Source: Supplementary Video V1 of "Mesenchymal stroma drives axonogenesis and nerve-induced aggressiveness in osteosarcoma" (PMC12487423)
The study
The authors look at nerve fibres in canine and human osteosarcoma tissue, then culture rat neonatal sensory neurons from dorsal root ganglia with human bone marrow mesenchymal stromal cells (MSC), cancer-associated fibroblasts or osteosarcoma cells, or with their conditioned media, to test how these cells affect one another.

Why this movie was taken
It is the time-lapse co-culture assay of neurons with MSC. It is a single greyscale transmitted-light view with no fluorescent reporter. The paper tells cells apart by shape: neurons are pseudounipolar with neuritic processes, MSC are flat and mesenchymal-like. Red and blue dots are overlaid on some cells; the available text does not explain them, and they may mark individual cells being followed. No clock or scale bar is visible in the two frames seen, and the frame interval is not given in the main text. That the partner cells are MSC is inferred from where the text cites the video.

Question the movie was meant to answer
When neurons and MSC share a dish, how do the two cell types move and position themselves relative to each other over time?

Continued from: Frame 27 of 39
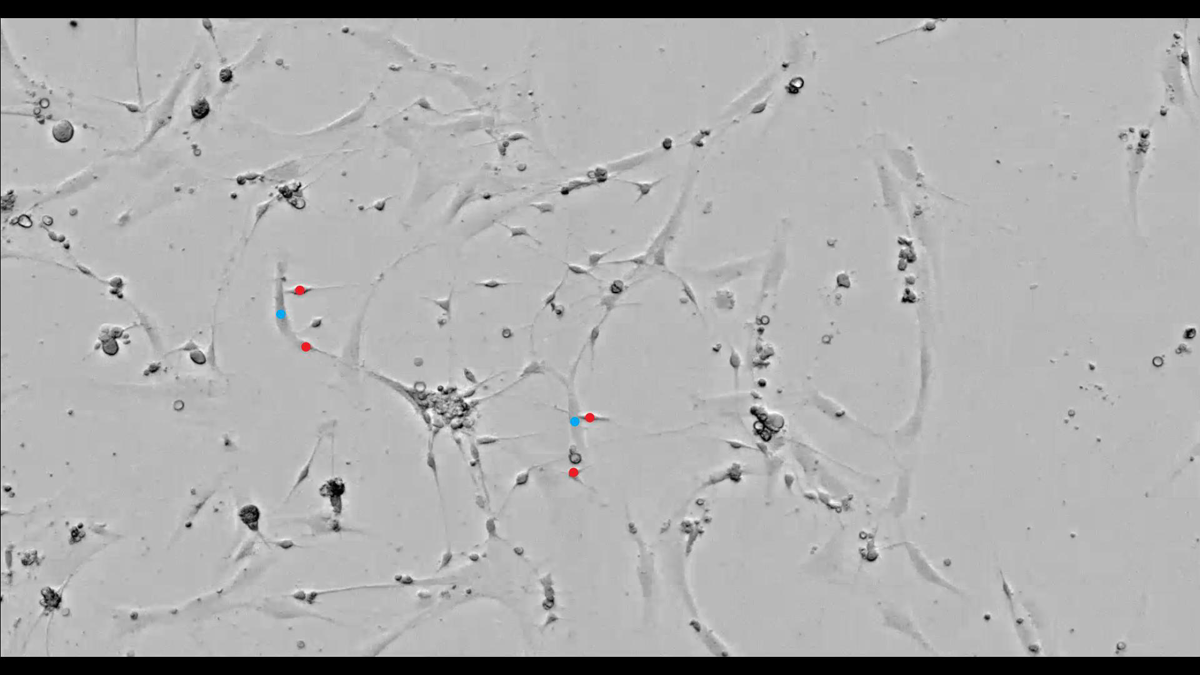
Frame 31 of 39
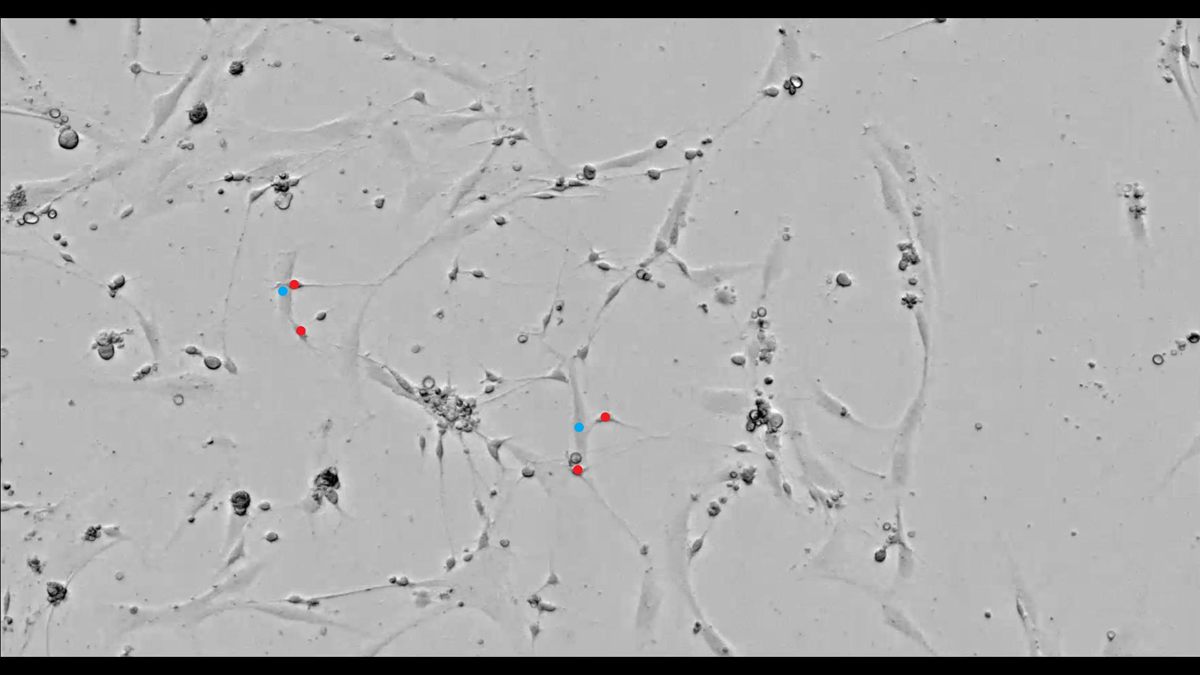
Contact with an MSC now proves persistent on one side of the main clump and looser on the other. On the left, the third marked neuron finishes closing in: it slides onto the MSC's flank early and stops there. Its long, straight trailing process stays fixed to the arm of an unmarked flat cell, which is drawn into a corner at the attachment, as expected if the process carries tension. This neuron once sat on that flat cell's tip, so it has moved from one flat cell to another. The MSC's marked body then shifts up to the neuron, fastest at the end. The lower neuron moves the same way and keeps nearly the same gap, as if adherent to the MSC's tip, while its link to the clump becomes hard to trace.

On the right, the upper neuron moves off, nearly doubling its gap to the MSC, so "docking" was too strong there. A process still joins it to the MSC and another extends outward, so pull from outside or gliding could explain this. The MSC edges closer to the lower neuron, which holds still and shows a long cord to the spindle-shaped MSC below, reviving that proposed anchor.

Below the main clump, a spindle cell loses its long upper process and rounds up beside a dark cell cluster, as expected when an anchor under tension lets go.

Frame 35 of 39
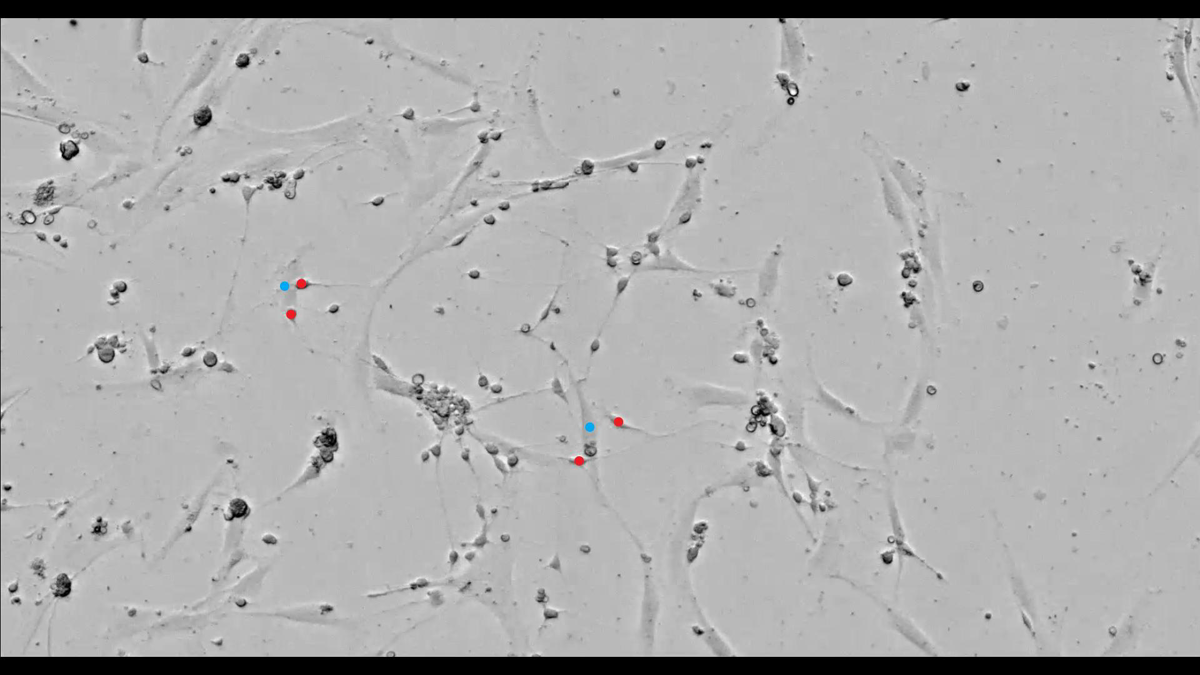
Neuron–MSC contact now behaves as a mechanical coupling, with partners moving together. On the left, the MSC draws in from both ends, to roughly half its earlier length, and the lower neuron is steadily brought up along it, cutting its gap to the MSC's marker by about a third. Retraction of the MSC's lower end probably carries the attached neuron. The upper neuron stays on the flank, shifting outward only slightly late on.

On the right, the MSC and upper neuron shift the same way with their gap almost unchanged, while the neuron's outward process now reaches the neighbouring clump. That process is curved rather than straight, so a strong pull along it is doubtful unless it is pinned partway; MSC crawling is the alternative. The lower neuron moves closer to the MSC and lines up with a cord to the main clump. The MSC's lower end now runs on into the long cord that met the lower neuron before, so the flat cell has probably spread down onto it, and which cell the cord anchors is no longer clear.

At the far left, an unmarked flat cell loses its long process to a dark cell group and contracts to a stub, so some contacts still fail.

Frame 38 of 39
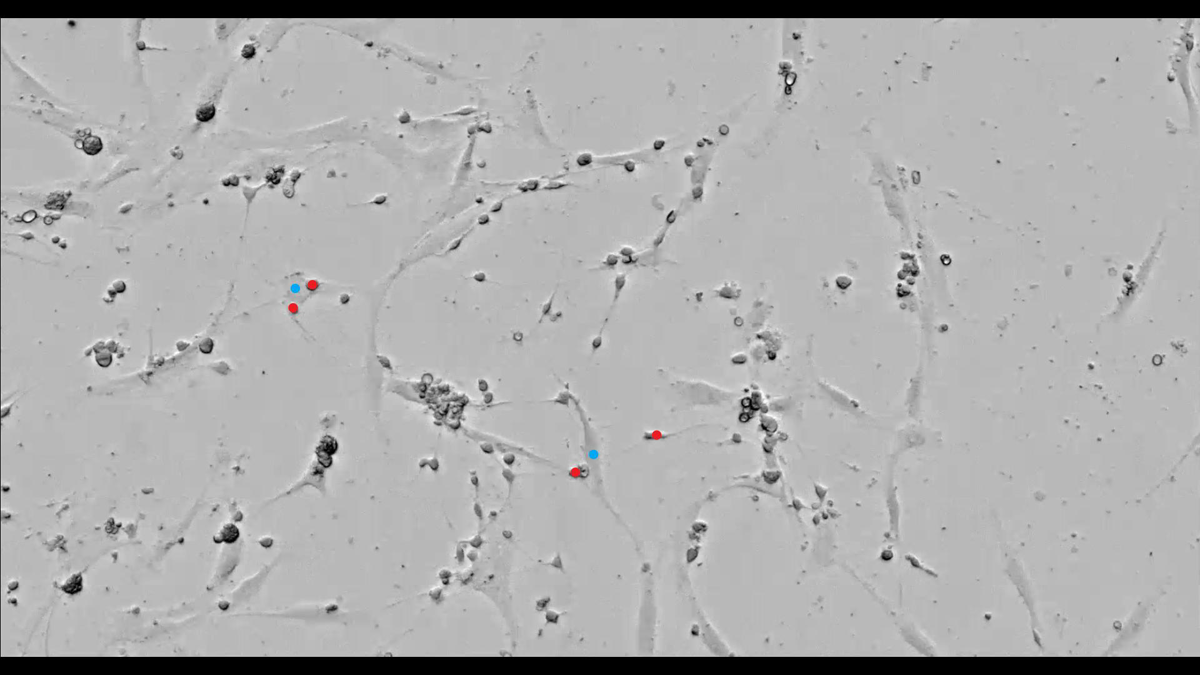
On the right, the MSC–neuron coupling gives way, while on the left it holds. The MSC and upper neuron are still joined by a fine process as the MSC slides steadily downward and the gap between them widens; then that link disappears and the neuron jumps toward the neighbouring clump in one frame, several times its usual step, bringing the gap to more than double. Its outward process now spans a shorter distance, so recoil after detachment is a good explanation. That process is curved before and after, however, and one frame cannot exclude fast gliding along it. The coupling was therefore only temporary here. The MSC's long upper links also fade while its cord to the main clump persists, and it draws closer to the lower neuron.

On the left, the MSC keeps contracting into a small, ragged-edged patch, through rear retraction or perhaps failing health. Its body and the upper neuron move together toward the main clump's side, along the neuron's long process, keeping their spacing, while the lower neuron creeps up and narrows its gap. A process from the small-cell group beyond now appears to reach this MSC.

Overall, both partners move and meet, but contacts survive only while adhesion outlasts traction; attraction by secreted factors remains unproven.

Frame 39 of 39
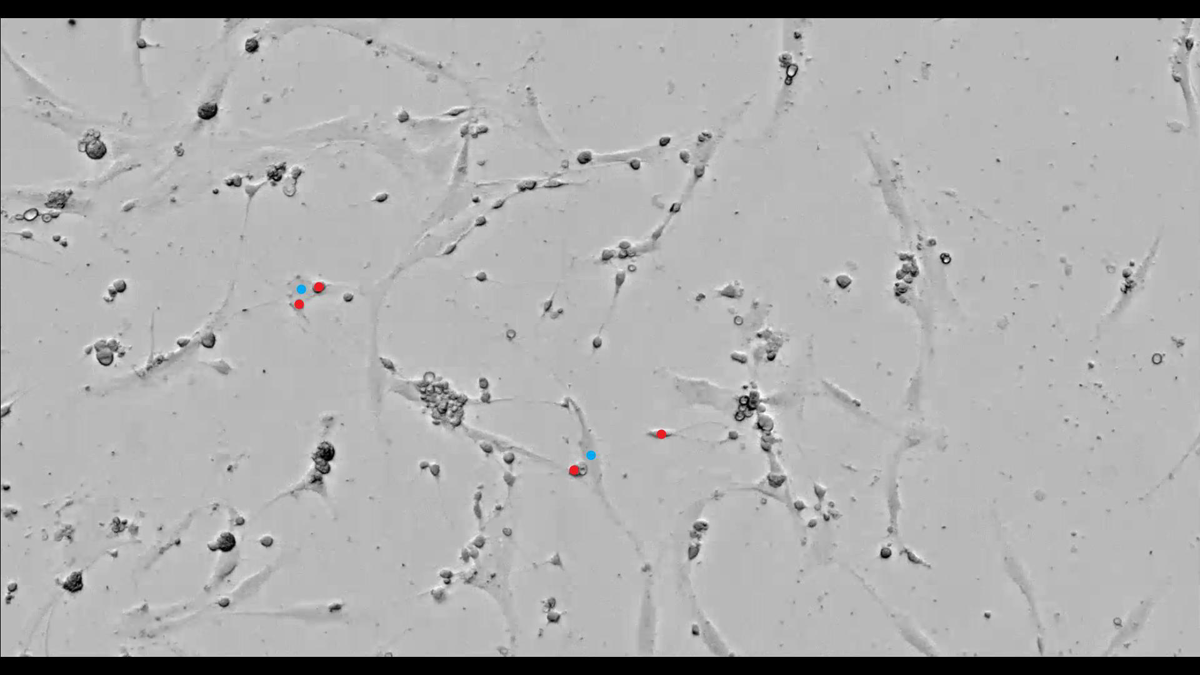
On the left, the MSC-like cell, now a small ragged patch, and both attached neurons shift together toward the main clump by similar steps. Unmarked small cells between them and the clump move the same way about half as far, whereas clusters on the other side hardly move, so the pull or crawl is local to this side. The lower neuron, which had been creeping up, now joins in, and its trailing process shortens. Attached cells being pulled along the upper neuron's long process would explain this, as would MSC crawling with rear retraction. The process from the small-cell group beyond still reaches the MSC, so this contact tolerates the shift.

On the right, the released upper neuron moves only slightly farther toward the neighbouring clump. That small step after the earlier jump fits recoil settling as tension falls, though gliding remains possible. The right MSC and lower neuron barely move and stay close, with their cord to the main clump intact.

The movie thus ends with one trio gathered around a contracted MSC and one partly broken trio: neurons and MSC meet by mutual movement, but contact does not guarantee retention. Without controls, attraction cannot be separated from adhesion and traction.

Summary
Sensory neurons hold on through adhesive processes that can carry tension, while MSC-like cells crawl, stretch and reshape, so the layout depends on adhesion balanced against traction. Cell types are inferred from shape. Frame numbers serve as times because the interval is unknown.

At frame 1 the cells are attached and partly networked. By frame 13 neurites and flat cells form straight cords, the main neuron clump compacts, the left marked MSC has moved outward, and the right one has put an arm to a neuron pair. Between frames 13 and 24 the right MSC advances on that pair, while a neuron from the clump approaches the left MSC. By frame 31 a second neuron has reached that MSC's flank, leaving another flat cell; the trio then tightens, largely because the MSC contracts to less than half its length (frames 31–39). The right MSC gains its lower neuron, but the upper one moves off, then jumps away near frame 38 as their link disappears. Adhesion and traction could explain this; actin, integrins and secreted factors were not observed.

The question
The movie answers partly. Both cell types move, and the followed cells mostly end closer together. On the left, the gap between the third marked neuron and the MSC nearly doubles by frame 16, then closes by frame 31, with the neuron making much of the final approach. On the right, the MSC does most of the approaching (frames 13–24), its lower neuron is close by frame 39, and its upper neuron escapes (frames 31–39). Neurons therefore travel as well as MSC, and contact can be lost. With few, selected cells and no neuron-only, MSC-only or cell-free control, directed attraction cannot be separated from chance encounters, guidance or pulling.

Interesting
First, the upper right neuron jumps outward when its link to the MSC disappears (frames 37–38), about six times its usual step, then moves only slightly. This suggests stored tension, but its outward process is curved, so gliding is possible; moderately sure of the event, less of the cause. Laser-cutting single links and measuring recoil, with and without cytochalasin, known to lower neurite tension (PMC5478281), would test it.

Second, two neurites join into one cord by frame 19 and stay joined at frame 21; their fork slides back by frame 22, and one strand breaks (frame 23) and is gone by frame 24. Adhesion and tension may set bundling reversibly, as in olfactory axons (PMC5478281); moderately sure of the event, less of the cause. Axon labelling, faster imaging and blocking NCAM or L1 would help.

Third, small process-bearing cells above the main clump (frame 1) give way to rounder cells, several lined up along flat cells (frames 31–39), while the left MSC shrinks to a ragged patch. MSC may become preferred tracks, or cells may be withdrawing through stress; low confidence, since individuals were not followed. Neuronal, Schwann and viability labels, plus neuron-only cultures, would distinguish these.

